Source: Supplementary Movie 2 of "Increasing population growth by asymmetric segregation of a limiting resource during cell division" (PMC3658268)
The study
The authors move budding yeast from rich medium to media poor in a metal such as zinc, follow single cells and their lineages by automated time-lapse microscopy in a microfluidic flow cell, and ask how growth, division and the vacuole, a storage site for zinc, are related.

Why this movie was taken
It belongs to the experiments on cells deleted of VAC17, a gene needed to transport the vacuole toward the bud. The cell grows in semi-low zinc (LZM medium with 300 µM zinc), held in a flat layer with medium flowing above a membrane. One panel, in what looks like bright field. The coloured dots appear to be added by the tracking analysis: blue marks a mother cell, red marks daughter cells. The vacuole is not visibly labelled in the frames supplied. In the general method, images were taken every 6 min at 30 °C; the interval between movie frames is not stated, and no clock or scale bar is visible.

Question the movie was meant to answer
How do a cell without VAC17 and any progeny it produces behave over time in semi-low zinc, and which cells bud or divide?

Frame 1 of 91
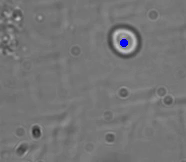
A single budding yeast cell lacking VAC17 is starting its lineage here as the designated mother: one isolated, slightly oval cell with a smooth outline and no visible bud. It is therefore probably in G1, though a very small bud above or below the cell would be missed.

Yeast divides asymmetrically, the mother keeping her own body while a bud grows from her surface and separates as a smaller daughter. In other work, Vac17 links Vac8 on the vacuole membrane to the myosin Myo2, which pulls part of the vacuole along actin cables into the bud. Without Vac17, the mother usually keeps the vacuole, and the daughter has to build one anew. The vacuole stores zinc, loaded through Zrc1 and Cot1 and released through Zrt3 when zinc runs short. LZM contains chelators, so much of the nominal 300 µM zinc is probably not freely available.

The experiment thus separates inheriting cytoplasm from inheriting a zinc store. If the store sustains division, the mother might keep budding while her daughters delay or stop; if new vacuoles form quickly, or external zinc suffices, both should bud. No vacuole can be identified in this unlabelled cell, so its zinc reserve and vacuole retention remain inferred.

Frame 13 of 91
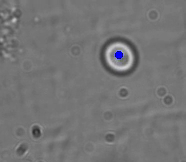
The mother is enlarging without budding. Her outline widens gradually by roughly 12 to 14 percent, yet stays smooth and slightly oval. Growth spread over the whole surface fits G1, before polarity proteins around Cdc42 concentrate secretion at one bud site. The debris lying in the sample nearby keeps its sharpness, which argues against a refocus of the whole field, although a change in her own height could exaggerate the gain.

She is therefore probably still taking up nutrients and making protein and wall, so her zinc supply has not stopped growth. In other work, growth through G1 dilutes the inhibitor Whi5 while Cln3 helps trigger Start, committing the cell to budding. She may simply not have reached that threshold, or the shift to poor medium may have raised or delayed it. Vacuole swelling could also add volume without much biosynthesis. Since she has not yet produced a daughter, the effect of lost vacuole inheritance is still untested.

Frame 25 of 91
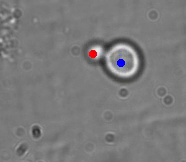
The mother has passed Start and begun her first bud, so her unbudded growth was a long G1 rather than an arrest. She keeps enlarging at first, then nearly stops as a small protrusion breaks her outline at one site. The bud then swells quickly to roughly half her width, still joined at a narrow neck. This is a switch in where growth goes: Cdk1 with G1 cyclins probably activated Cdc42 at that site, so actin cables and Myo2 now deliver secretory vesicles and wall material into the bud while a septin ring holds the neck. The daughter mark therefore labels a bud, not a separated cell.

In wild-type cells the same Myo2 motor pulls vacuole into the bud at about this stage. Here the bud grows without Vac17, so that transport is evidently not needed for bud emergence or early growth. The mother's own zinc store, or zinc from the medium, could be supporting it. Whether the bud holds any vacuole cannot be seen, and the real test comes when the daughter must bud herself.

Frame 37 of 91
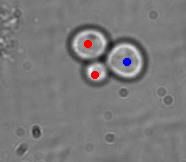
The mother has completed one cycle and started another: her first bud swells steadily to nearly her own size, then she opens a second bud next to the old neck. Her outline first draws to a point there, so the new bud is probably hers, although it soon touches the first daughter too. Budding beside the previous site suggests the axial pattern typical of haploids, in which landmarks such as Bud3 and Axl2 direct Cdc42 there.

Rebudding implies that mitosis and cytokinesis have finished, and the first daughter's tilt away fits separation. The mother's second bud follows her first far sooner than her initial long G1 would predict, so she has probably adapted or still has enough zinc.

The daughter remains unbudded despite her size, so small size alone may not explain her lag. In other work, daughters without a vacuole must build one before passing Start, partly through TORC1-Sch9 signalling. She has had little time since separating, though, so an ordinary daughter G1 remains possible.

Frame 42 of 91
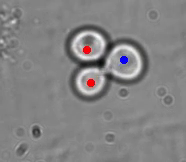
The mother is putting her growth into the second bud, which expands from roughly half to about four-fifths of her width while her own size barely changes. At the end a faint bridge appears between her tapered corner and this bud as it shifts away from the first daughter. The bridge supports the parentage inferred earlier, but it could be either the old neck or a very small new bud starting at the same pole, so whether the second bud has separated cannot be decided.

Bud expansion slows toward the end. In other work, growth ebbs as mitotic Clb-Cdk1 disperses the polarity machinery and the nucleus moves to the neck and divides through it. She is therefore probably late in this cycle, though no nucleus can be identified. Evidently she can supply a second bud without Vac17.

The first daughter stays unbudded and scarcely grows, so the asymmetry with her mother is lengthening. A dark patch inside her becomes more distinct and might be a newly forming vacuole, but focus could produce it too. Slow zinc-limited growth or an extended G1 fits equally well; permanent arrest is not shown.

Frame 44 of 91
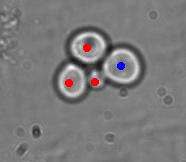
The mother has started a third bud almost as soon as her second daughter came free. The second daughter swings away, and her tapered end, probably her birth pole, no longer faces the mother. A small new bud swells in the gap to about two-fifths of the mother's width. The mother's outline tapers toward it, so it is probably hers, although it also lies against the second daughter.

Mothers in other work often rebud quickly because they are already large and lack the Ace2-dependent, daughter-specific delay of Start. A retained vacuole and its zinc could help here too, but the speed alone cannot separate these causes.

The first daughter remains unbudded through another maternal cycle, which makes an ordinary short G1 less likely. Her dark patch persists, favouring a real internal structure, but its identity is unproven.

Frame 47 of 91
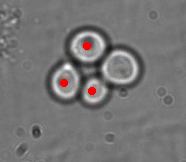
The mother is now in the fast bud-growth phase of her third cycle: the new bud swells steadily from about two-fifths to roughly two-thirds of her width while her own size barely changes. The bud's narrower side faces her, strengthening the case that it is hers. Its rounded form suggests that secretion has spread from the tip over the bud surface, as in other work when Clb-Cdk1 rises in G2. She can thus supply a third bud without Vac17, though from stored or external zinc remains open. Her tracking mark vanishes at the end, but her intact outline gives no sign of death.

The expanding bud probably pushes the second daughter outward. Her pointed end becomes sharper and brighter, which could be her birth pole seen better or local growth before budding; no separate bud is resolved.

The first daughter still has no bud and keeps her dark patch, so her delay lengthens without proving arrest. A faint structure in the central gap may be overlapping cell halos or an out-of-focus bud.

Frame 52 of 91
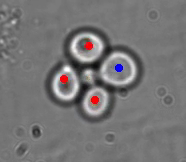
The mother has probably finished her third cycle and begun a fourth bud, while neither older daughter has budded. The third daughter lengthens modestly into an oval and shifts outward as the contact between her and the mother opens, which fits separation, though cytokinesis itself is not resolved. A compact bud then appears abruptly in the central gap and enlarges. The mother's outline had already tapered toward that spot, so it is probably hers, but it also lies close to the third daughter. The faint structure noted there earlier was probably overlapping halos, since no discrete bud emerged until now.

Her third daughter looks smaller than the first two did near separation, perhaps because rapid rebudding leaves less time for bud growth.

The second daughter's bright tip does not enlarge, favouring a birth pole over a bud. A dark patch develops inside her, resembling the first daughter's. Both could be building new vacuoles before Start, though focus or another dense structure could explain the patches.

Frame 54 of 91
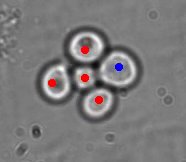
The mother is now driving rapid growth of her fourth bud, which expands from about a third to a little over half her width while her own size barely changes. A paler bridge joins it to her tapered side, strengthening the case that it is hers. Its squarish outline probably reflects confinement among the surrounding cells as secretion expands its wall. The second daughter is displaced outward, abruptly at the end, and the third daughter tilts. Both fit pushing by the bud, and the tilt also supports the third daughter's separation.

The second daughter's bright tip stays distinct, only slightly dimmer at the end, and does not enlarge, further favouring a birth pole or material attached there over a growing bud. She and the first daughter remain unbudded; the third widens slightly, though her tilt may contribute.

The dark patches persist in the two older daughters, but the mother, expected to retain the vacuole, shows none. This weakens my earlier suggestion that the patches are new vacuoles, although focus or vacuole contents could differ between cells.

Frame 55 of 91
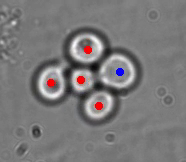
The mother is still feeding her fourth bud, which widens from a little over half to about two-thirds of her width while her own size stays nearly constant. A pale bridge still joins it to her tapered side, so nothing yet indicates separation. Secretion probably continues over much of the bud surface, since it is filling out broadly. As it expands, the second and third daughters shift outward, consistent with turgor-driven growth pushing on confined neighbours.

The second daughter's bright tip now dims, and a faint pale extension interrupts her dark halo there. Since the extension appears just as the tip loses its brightness, it may be the same material coming into view as she turns. A small, out-of-focus bud beside her birth pole, where axial budding would place it, or overlapping halos could look the same. The first and third daughters show no bud, so the mother remains the only cell clearly dividing.

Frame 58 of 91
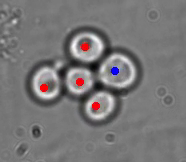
The mother is bringing her fourth bud close to full size: it fills out from about two-thirds to three-quarters of her width, mostly early on, and rounds up. A pale bridge remains, so she has probably not yet separated from it.

As the second daughter is pushed outward, the faint extension beside her pointed end resolves into a small, discrete knob that moves with her. This favours a physical attachment over an overlapping halo. Her bright tip disappears from her outline as the knob comes into view just outside it, so the two are probably the same structure seen from a changed angle, present since she separated. It barely enlarges, so wall material at her birth pole, attached debris or a bud that stalled early all fit, and sustained growth would be needed to show that she has passed Start.

The older first daughter still has no bud. No daughter has therefore clearly begun a cycle, and whether lacking an inherited vacuole delays or blocks them is still open.

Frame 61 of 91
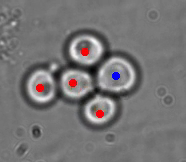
The mother is probably completing her fourth cycle. Her fourth bud widens from about three-quarters to four-fifths of her width, and the pale bridge between them fades early into a darker gap. By the end the bud's mother-facing side tapers, as a birth pole does once chitinase and glucanases, such as Cts1, digest the septum. Separation is therefore likely, but a tilt could also hide the neck, and no new maternal bud is resolved.

The second daughter's knob moves outward with her and becomes sharper but does not enlarge, although the mother's buds roughly doubled in width over similar spans. Attached debris or wall material is therefore favoured, with a stalled or very slow bud still possible.

The third daughter develops a dark patch and shows a small pale point toward the gap, either a birth pole or a very early bud. A faint rounded contour in the mother might be her retained vacuole, but without a label this is a guess. The first daughter remains unbudded.

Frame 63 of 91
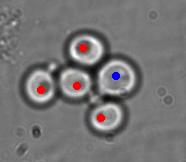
The mother and her newest daughters have a small new structure between them, which could be a fifth bud or only wall left from earlier divisions. First a faint pale strand spans the gap, then a small knot of uneven brightness appears in it, as the third daughter shifts outward and turns. The knot lies close to the mother's tapered corner, near where she made earlier buds, so renewed axial budding is possible. However, no neck joins it to her, it also touches the fourth daughter's birth-pole side, and it comes into view just as the third daughter's pole swings away, as a wall remnant or overlapping halos could. Steady swelling would be needed to call it a bud.

The third daughter's small point no longer sits on her outline once she moves away, so it was probably part of this gap structure rather than her own bud.

The second daughter's knob still does not grow, further favouring debris or a stalled bud. The first daughter remains unbudded. The fourth daughter, now rounded with a gap beside the mother, is still probably separate, so the mother remains the only cell clearly shown to divide.

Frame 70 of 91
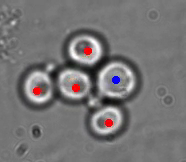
The mother's run of divisions has probably paused. She keeps her size and shows no growing fifth bud over an interval nearly as long as a full budding cycle earlier. The knot beside her tapered corner becomes more compact and brighter but does not swell, whereas her third bud roughly doubled in width in far less time. Wall remnants or a bud that stalled at once therefore fit better than active budding. A declining zinc reserve could be holding her before Start or halting bud growth, but zinc is not measured here and an extended G1 fits too.

The fourth daughter develops a dark patch that moves from one side of her to the other, so it is probably a mobile internal structure, although rotation could contribute. All four daughters now have such patches and remain without a growing bud, and the second daughter's knob is still static. New vacuoles remain possible, but evidently neither the patches nor separation has been followed by visible division.

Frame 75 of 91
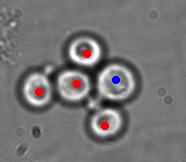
The mother's pause is turning into a sustained delay. She has gone more than twice her recent bud-to-bud interval since her fourth bud appeared, yet she keeps her size and makes no growing bud. The small knots beside her and the second daughter stay the same size, further favouring wall remnants, debris or stalled buds over active budding.

The three older daughters do not widen, but the fourth is about 5 percent wider than at frame 63, so growth may be continuing slowly in her without a bud. The lineage is probably short of some resource needed to pass Start more than of everything needed to enlarge. Zinc is a plausible candidate, but a general starvation or stress response that holds cells in G1 would look the same. All five cells keep intact, refractile outlines, so nothing suggests lysis.

A curved line seems to sharpen inside the mother on the side away from the knot. It lies where a fixed optical mark was visible before she moved over it, so it is not good evidence for a vacuole boundary, and her retention of the vacuole remains inferred.

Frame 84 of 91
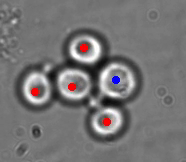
The whole lineage is now holding without division, but not entirely without growth. The mother has gone roughly four of her recent bud-to-bud intervals since her fourth bud appeared, and her first daughter has stayed unbudded about twice as long as the mother was watched before her own first bud. The fourth daughter keeps broadening slowly, now about 8 percent wider than at frame 63, while the mother and the other daughters do not widen. She could be passing through a slow daughter G1, or a swelling vacuole could be adding volume; a common focus change is unlikely, because her sisters do not widen with her.

The knots beside the mother and the second daughter still do not swell, so wall remnants or debris now look likelier than slowly growing buds. All five cells keep intact, refractile outlines, so this looks like quiescence or a prolonged G1 rather than death, though reversibility is untested.

The folds that seem to form in the mother coincide with a fixed optical mark, so they cannot be read as vacuole remodelling. Because mother and daughters have all stopped dividing, lost vacuole inheritance alone cannot explain the halt; a shared shortage, perhaps of zinc, is plausible, with the missing vacuole perhaps explaining why daughters never visibly began.

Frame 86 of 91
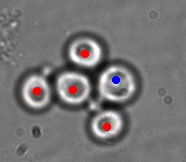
The lineage is still holding: none of the five cells buds, their outlines remain intact and refractile, and the knots beside the mother and second daughter do not swell. Two frames are too short to judge the fourth daughter's slow widening. This extends the evidence for quiescence or a prolonged G1 without showing what the cells lack.

In the fourth daughter, between the mother and the second daughter, a dark area spreads from one side toward the center. Her contents may still be moving or her vacuole enlarging, as can happen in non-dividing cells, but a slight focus change could produce the same effect.

The mother's apparent folds change in the last step just as all the cells and the neighbouring debris shift together with the stage while the optical marks stay put. The change is therefore best explained by her body moving across a fixed mark, and it gives no evidence that her vacuole changed.

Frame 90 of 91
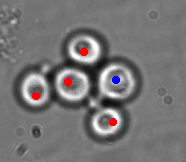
The lineage stays without division: neither the mother nor any of her four daughters buds, all outlines remain intact, and the knots beside the mother and second daughter still do not swell. The fourth daughter is the exception to the standstill in size. She has become rounder and about 11 percent wider since frame 63, while the mother stays constant and the first daughter, if anything, narrows. A reversible quiescence or long G1 remains likelier than death, and at least one daughter may still be enlarging within it.

The dark area in the fourth daughter now occupies much of her center. An enlarging vacuole could account for both this and her widening, but focus and the wandering tracking mark, which hides part of her, leave that a guess.

Over the movie, the mother probably completed four cycles, while no daughter clearly divided. That asymmetry fits mothers living on a retained vacuolar zinc store until it ran low, with daughters lacking one. Zinc and vacuoles were not measured here, though, and one lineage without a wild-type or zinc-replete comparison cannot separate this from general nutrient limitation.

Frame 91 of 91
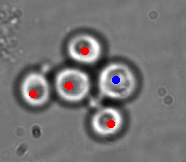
The lineage ends in the same non-dividing state: over this single step the mother and her four daughters keep intact outlines, no bud appears, and neither knot swells.

The daughters do not all carry equal weight as evidence. The first stayed unbudded while her mother went on to make three more buds in the same medium, so she best supports a daughter-specific block, perhaps from lacking an inherited vacuole. She had also come close to the width at which her mother first budded, so she was probably not simply too small. The fourth separated about when the mother stopped and went on widening, by about 12 percent since frame 63, so she may have been in a slow G1 when filming ended, and a shared shortage could explain her lack of a bud on its own. The mother-daughter contrast therefore rests mainly on the older daughters. Restoring zinc would test whether the halt is reversible, and a vacuole marker would test who holds the store.

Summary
A budding yeast mother without Vac17 divides repeatedly, while her daughters never clearly start. In other work, Vac17 links the vacuole to Myo2, which carries it into the bud; without it the mother keeps the old vacuole and the daughter makes a new one, which must reach a certain size before she buds [PMC4586482]. Times are frame numbers, since the movie's interval is not stated.

The mother began unbudded (frame 1), enlarged by about a third in width, and opened her first bud at frame 23, probably after a long G1. Further buds became visible at about frames 34, 43 and 51, mostly near earlier bud sites, at intervals that shortened from 11 to about 8 frames, with little change in her own size.

The fourth daughter probably separated around frame 61. The mother then made no growing bud through frame 91, nearly five recent bud-to-bud intervals after her fourth bud appeared. All five cells stayed intact, suggesting quiescence or prolonged G1 rather than death. The halt was in division rather than in all growth: the fourth daughter widened by about 12 percent from frame 63 to 91. A shared shortage, perhaps zinc, is plausible but was not measured.

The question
The movie answers this partly. The mother made four buds and probably completed four divisions; no daughter clearly budded or divided by frame 91. The first daughter is the best evidence: she stayed unbudded after about frame 36 while her mother made further buds in the same medium. The fourth is weak evidence, because she separated as the mother stopped and was still widening. A static knob beside the second daughter leaves her own budding uncertain, but it never grew.

The behaviour fits a mother living on a retained zinc store. However, vacuoles and zinc are not visible, and one lineage without wild-type or zinc-replete comparisons cannot establish the cause. Another movie of the study is captioned as a split into dividing mothers and non-dividing daughters, so this asymmetry is not seen in this lineage alone; that caption does not give the strain.

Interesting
1. Bright knots beside the mother and second daughter persist without growing (from about frames 63 and 56). The second daughter's knob is probably the bright tip at her birth pole, visible since frame 44 and seen from a new angle. They could be buds stalled after Start, which would mean that the halt is not purely in G1, or wall remnants and debris. I favour the latter, with low confidence. Septin, Whi5 and wall markers would distinguish them.

2. The first daughter (by frame 42) and the fourth (by frame 91) come to about the width at which the mother first budded, whereas the second and third stay smaller, yet none clearly buds. Size alone probably does not hold back the first daughter, with moderate confidence, but it may contribute in the second and third. Measuring volume with Whi5 localization, then restoring zinc, would test this.

3. Dark patches develop in all four daughters, and in the fourth one the patch spreads as she widens. These could be new vacuoles, but confidence is low because focus and the tracking marks could contribute. The folds and curved line seen in the mother late in the movie lie over a fixed optical mark and say nothing reliable about her vacuole. Vph1-GFP, a zinc sensor and focal stacks would test who holds a vacuole.

